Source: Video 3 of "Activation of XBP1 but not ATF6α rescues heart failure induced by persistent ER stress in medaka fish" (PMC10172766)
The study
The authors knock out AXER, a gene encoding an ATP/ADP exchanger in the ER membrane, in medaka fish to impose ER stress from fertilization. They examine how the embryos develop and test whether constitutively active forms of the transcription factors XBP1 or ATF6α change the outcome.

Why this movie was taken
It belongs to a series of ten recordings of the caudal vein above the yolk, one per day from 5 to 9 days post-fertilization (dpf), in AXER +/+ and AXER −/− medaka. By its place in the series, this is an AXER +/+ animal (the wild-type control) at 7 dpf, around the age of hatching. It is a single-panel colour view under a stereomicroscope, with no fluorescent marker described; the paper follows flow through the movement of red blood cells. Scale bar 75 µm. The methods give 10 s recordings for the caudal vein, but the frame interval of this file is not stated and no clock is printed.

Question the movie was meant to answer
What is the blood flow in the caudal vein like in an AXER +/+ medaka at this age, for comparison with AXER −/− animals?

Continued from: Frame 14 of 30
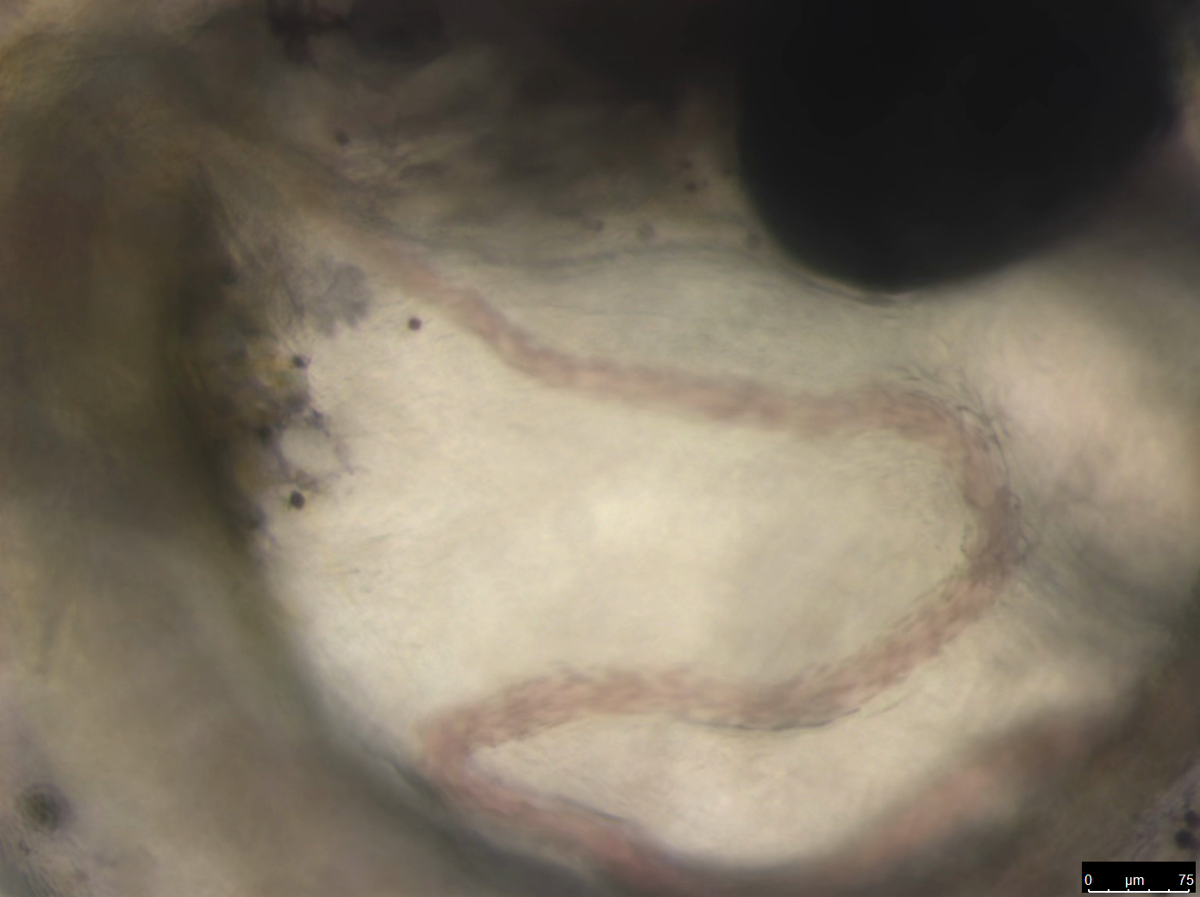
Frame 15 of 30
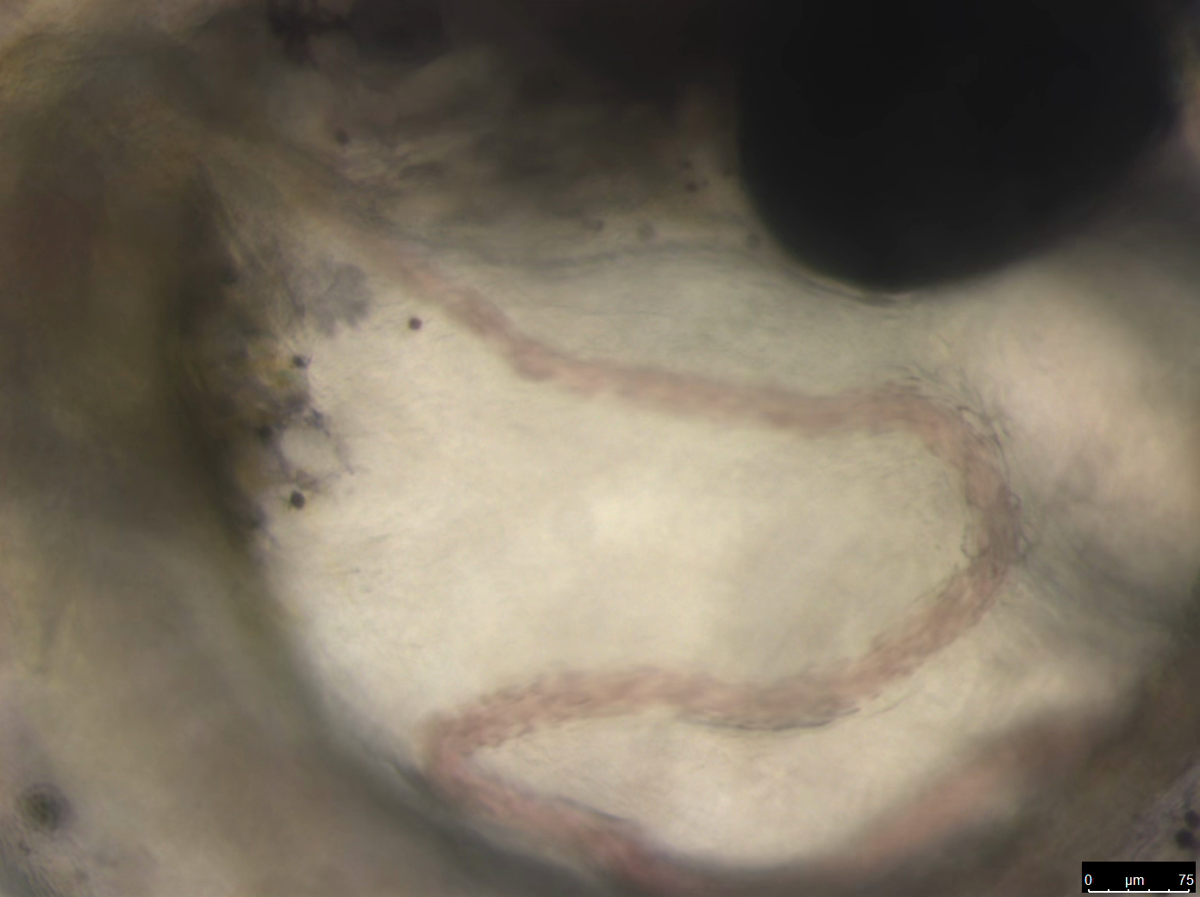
Erythrocytes keep streaming, and the stream remains in a slow phase: the upper limb's pattern advances only about 46 µm in this step, less than in the two before it. The short, separate cells upstream of the dip nevertheless merge into smoother patches, while those near the sharp turn stay distinct. A change confined to one stretch during slow flow points to cells overlapping or packing differently there more than to faster travel.

This short step keeps to the recurrence of about four frames. Medaka hearts beat about 160-175 times per minute around this stage at 28 °C [PMC7005164]. If each cycle of the stream is one beat, frames are roughly a tenth of a second apart and the clip lasts under 3 s. If instead the file spans 10 s, sampling a regular heart at fixed intervals would give a slower but still regular apparent cycle, whose length depends on temperature. The movie alone cannot separate these cases.

In the upper limb, cells bunch into a small step on the inner edge at the upstream bend, probably another passing cluster. Nothing stalls.

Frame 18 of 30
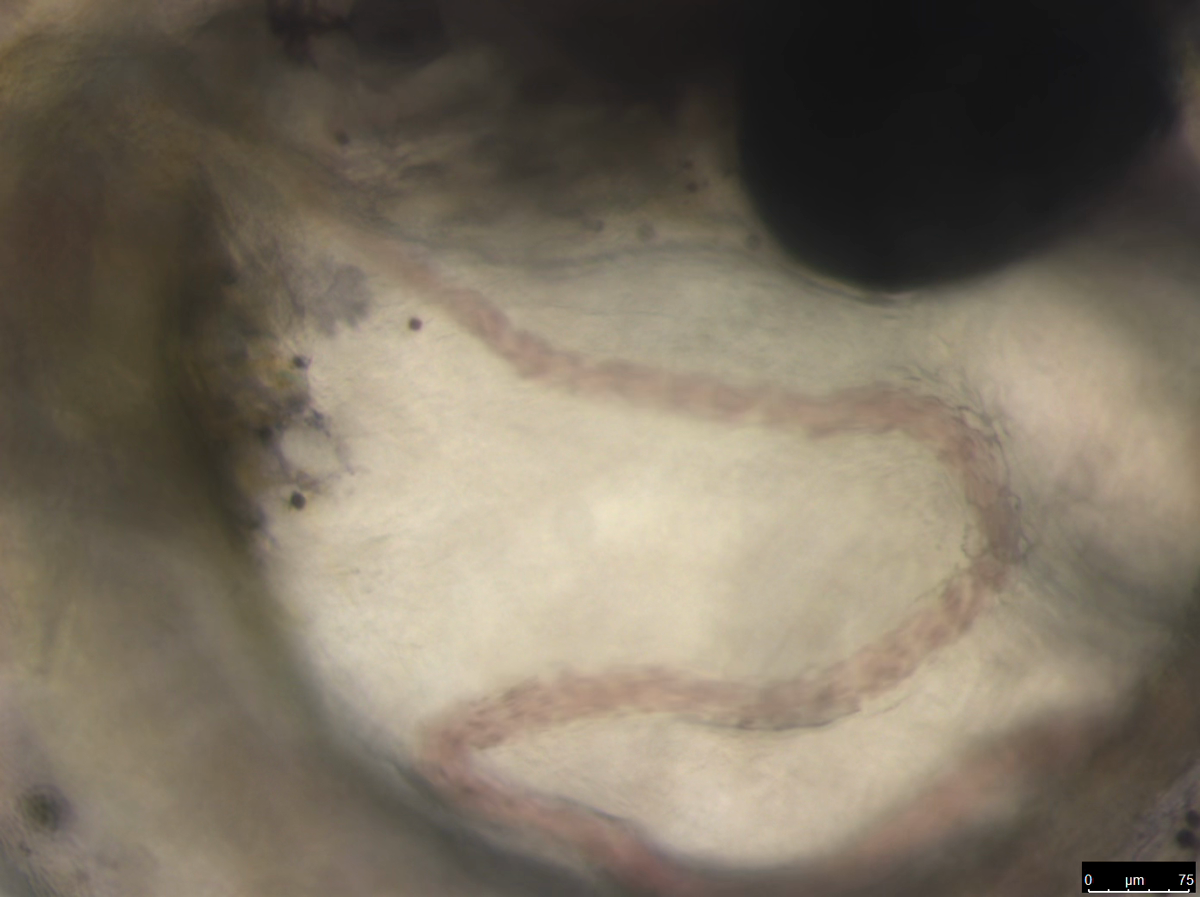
The erythrocytes run through a fast phase and then a slower one. The upper limb's pattern advances about 55 and 59 µm in the first two steps but only about 47 µm in the last. In the current frame, the upper limb's usually smooth column breaks into patches of cells with a notched inner edge, while the lower limb shows short, separate cells and small clumps, especially toward the wide bend. Since the melanophores and the wall line under the dip stay about as sharp as before, slower travel throughout the loop explains this better than refocusing, and continuity predicts that one unbranched vein slows in both limbs.

Packing contributes too. Upstream of the dip, the grain begins to rise while the stream is still fast, and the column there carries somewhat less blood by the end, so cell outlines are easier to see.

The step of bunched cells at the upper limb's upstream bend clears within one frame, as expected of a passing cluster. The wall line does not move and flow continues without stasis.

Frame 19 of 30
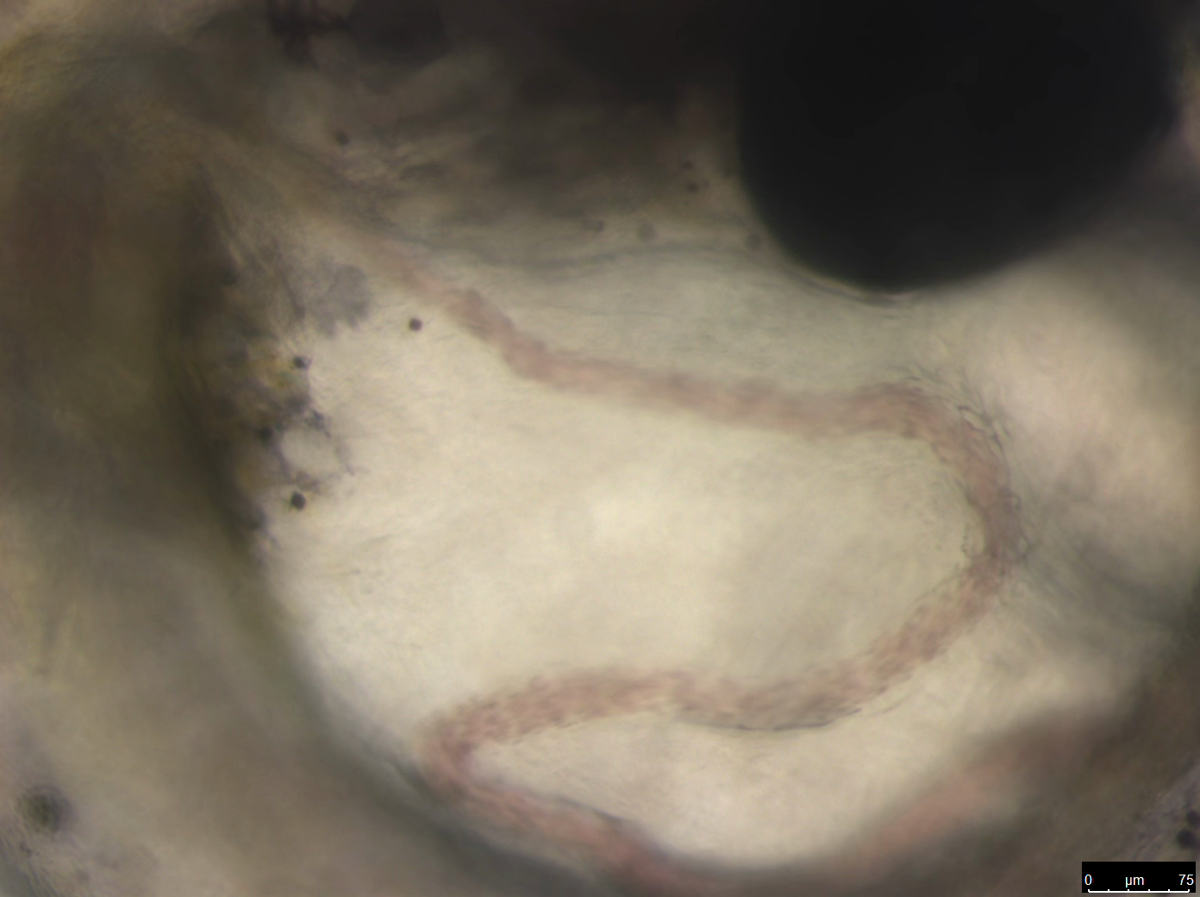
Erythrocytes keep streaming but stay in a slow phase, advancing about 47 µm in the upper limb and about 40 µm averaged over the whole vein. In the upper limb, the patches and notches along most of the inner edge have gone within one frame, although cells remain bunched at the upstream bend. The lower limb still shows short, separate cells, now clearly between the dip and the sharp turn as well. Because the stream did not quicken, the upper limb's smoothing cannot be put down to speed: its roughness one frame earlier was at least partly a passing stretch of uneven packing that has moved on.

Upstream of the dip, the clumps have given way to a more continuous band of cells, probably as better-filled blood moved in. On the dip's downstream side, the column takes a small step while the wall line below holds still, favouring cell rearrangement over constriction. Nothing stalls or pools.

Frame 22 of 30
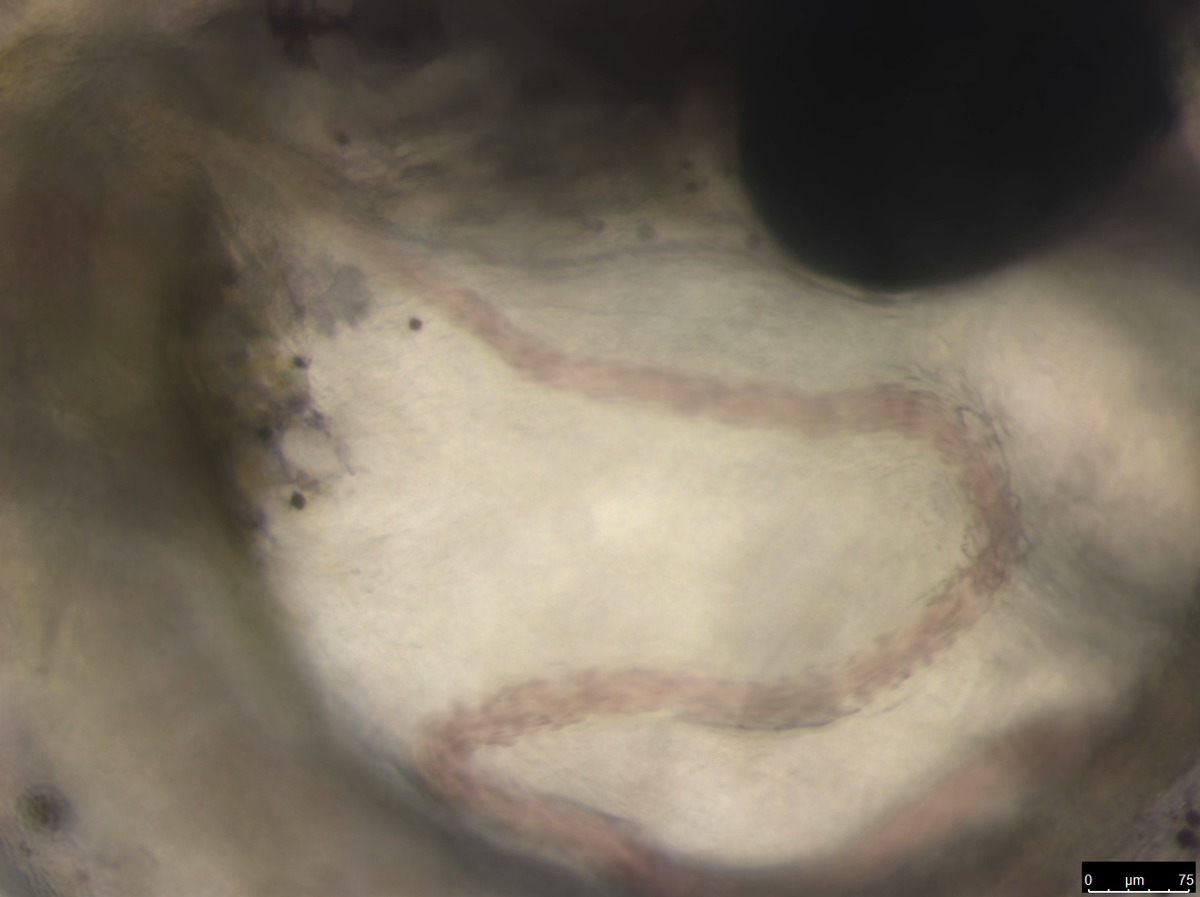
Erythrocytes keep streaming and pass through a fast phase, about 55 µm per frame in both limbs, before easing off toward the end, without any part of the vein stalling. In the lower limb, the separate cells between the dip and the sharp turn merge into smoother streaks as the stream quickens, and the small step on the dip's downstream side fills into a continuous band. By the last frame, short, separate cells return on both sides of the dip, most strongly upstream of it, where they scallop both edges of the column. The neighbouring stretches thus change in the same direction, as slower travel predicts, with looser packing probably adding to it between the dip and the sharp turn, where the column is palest.

A pale gap opens beside the tip of the wall line, but farther upstream the outer fringe holds more cells than before, so the pale strip does not widen there.

A greyish patch over the dip stays put while erythrocytes change beneath or beside it, so it is probably a stationary cell on the vessel wall, perhaps a pigment cell, and not denser blood. Bunching at the upper limb's upstream bend has cleared.

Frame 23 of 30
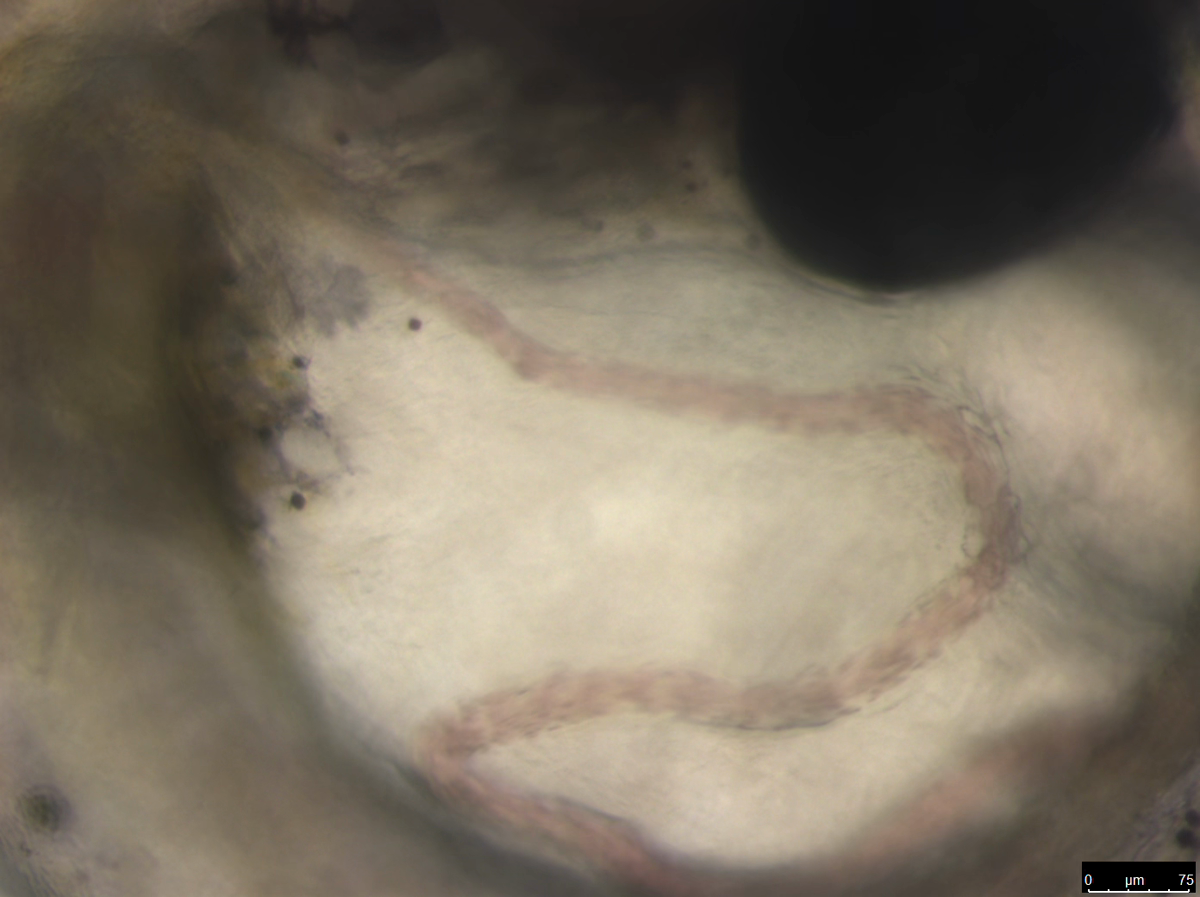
Erythrocytes keep streaming in a slow phase, advancing only about 40-45 µm in this step, and the uneven packing moves on. Upstream of the dip, the scalloped, clumpy band becomes a broader, more continuous column. Since the stream has not quickened, denser or better-overlapping cells arriving from upstream explain this better than faster travel. Between the dip and the sharp turn, separate cells remain as visible as in the previous frame, as expected while flow is slow.

At the same time, the column is kinked at the upstream bend of the upper limb: cells bunch on its inner edge and the column thins just beyond, much as at frame 11. Its recurrence where the vein changes direction suggests that local vessel shape draws arriving cells to one side, so passing supply alone is probably incomplete. The wall there is not visible, so a calibre change cannot be excluded.

The greyish patch over the dip has not moved, supporting a stationary cell. Flow continues without stasis.

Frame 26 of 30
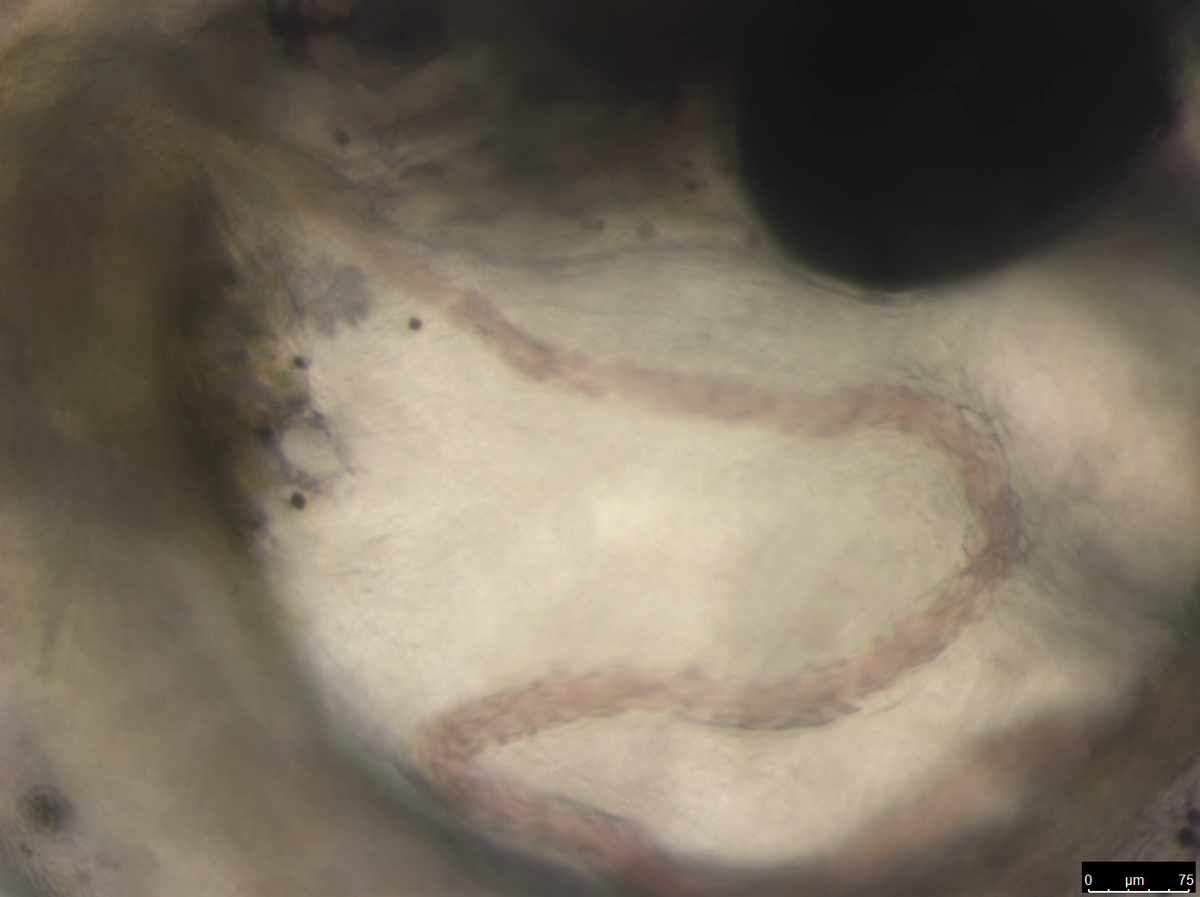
Erythrocytes keep streaming and pass through a fast phase and then a slower one: the upper limb's advance is about 55 µm in the first step, then about 51 and 44 µm. One frame in, cells of the lower limb merge into smooth streaks along the vessel axis, most clearly between the dip and the sharp turn. Over the next two frames short cells and clumps partly reappear, with a ragged inner edge. The wall line under the dip stays equally sharp, which argues against refocusing, though looser packing could contribute. Fast and slow phases continue to recur about every four frames, as pulsatile venous return would produce.

The step in the column at the dip's upstream end vanishes with the smoothing and returns with the grain. Its recurrence at one spot suggests that local vessel shape matters as well as passing cells. The stationary greyish patch also begins there and darkens the column abruptly, which may make the step look sharper than it is.

In the upper limb, the upstream kink clears within a frame as its cluster moves on. No stretch stalls or pools, consistent with an open wild-type circuit.

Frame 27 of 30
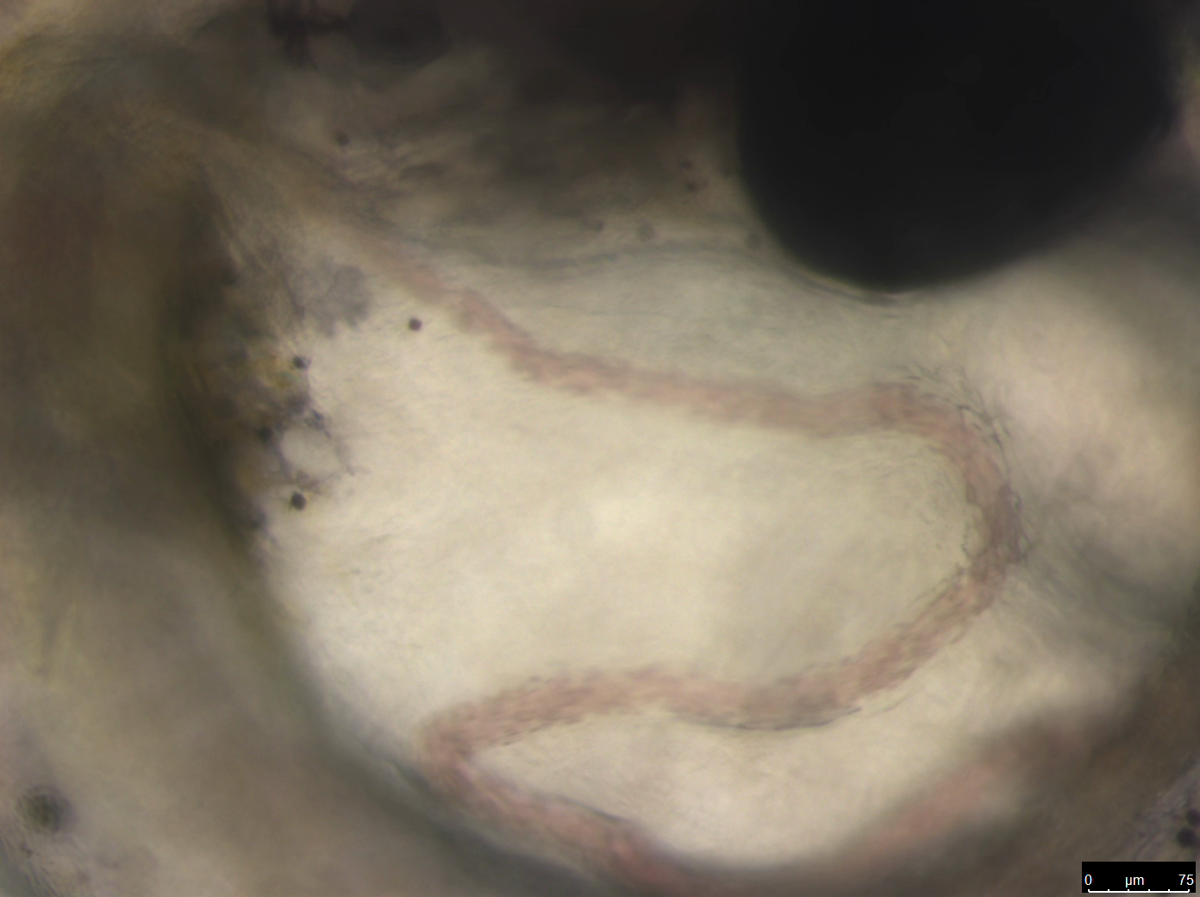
Erythrocytes keep streaming at one of their slowest paces, about 40 µm in this step. Short, separate cells show near the sharp turn and between the dip and the wide bend, and the grain rises somewhat in both stretches, as slow travel predicts. The step at the dip's upstream end nevertheless disappears within the frame, leaving a more even inner edge. It can therefore clear without the stream speeding up, which favours a passing cluster, with vessel shape perhaps influencing where clusters show.

Upstream of the dip, the ragged clumps along the inner edge become a more continuous band of aligned cells beside the unchanged pale strip. In the upper limb, the column thins and kinks again at the upstream bend, strengthening the case for a local influence there, although a calibre change cannot be excluded without a visible wall.

The wall line under the dip holds still and no stretch stalls.

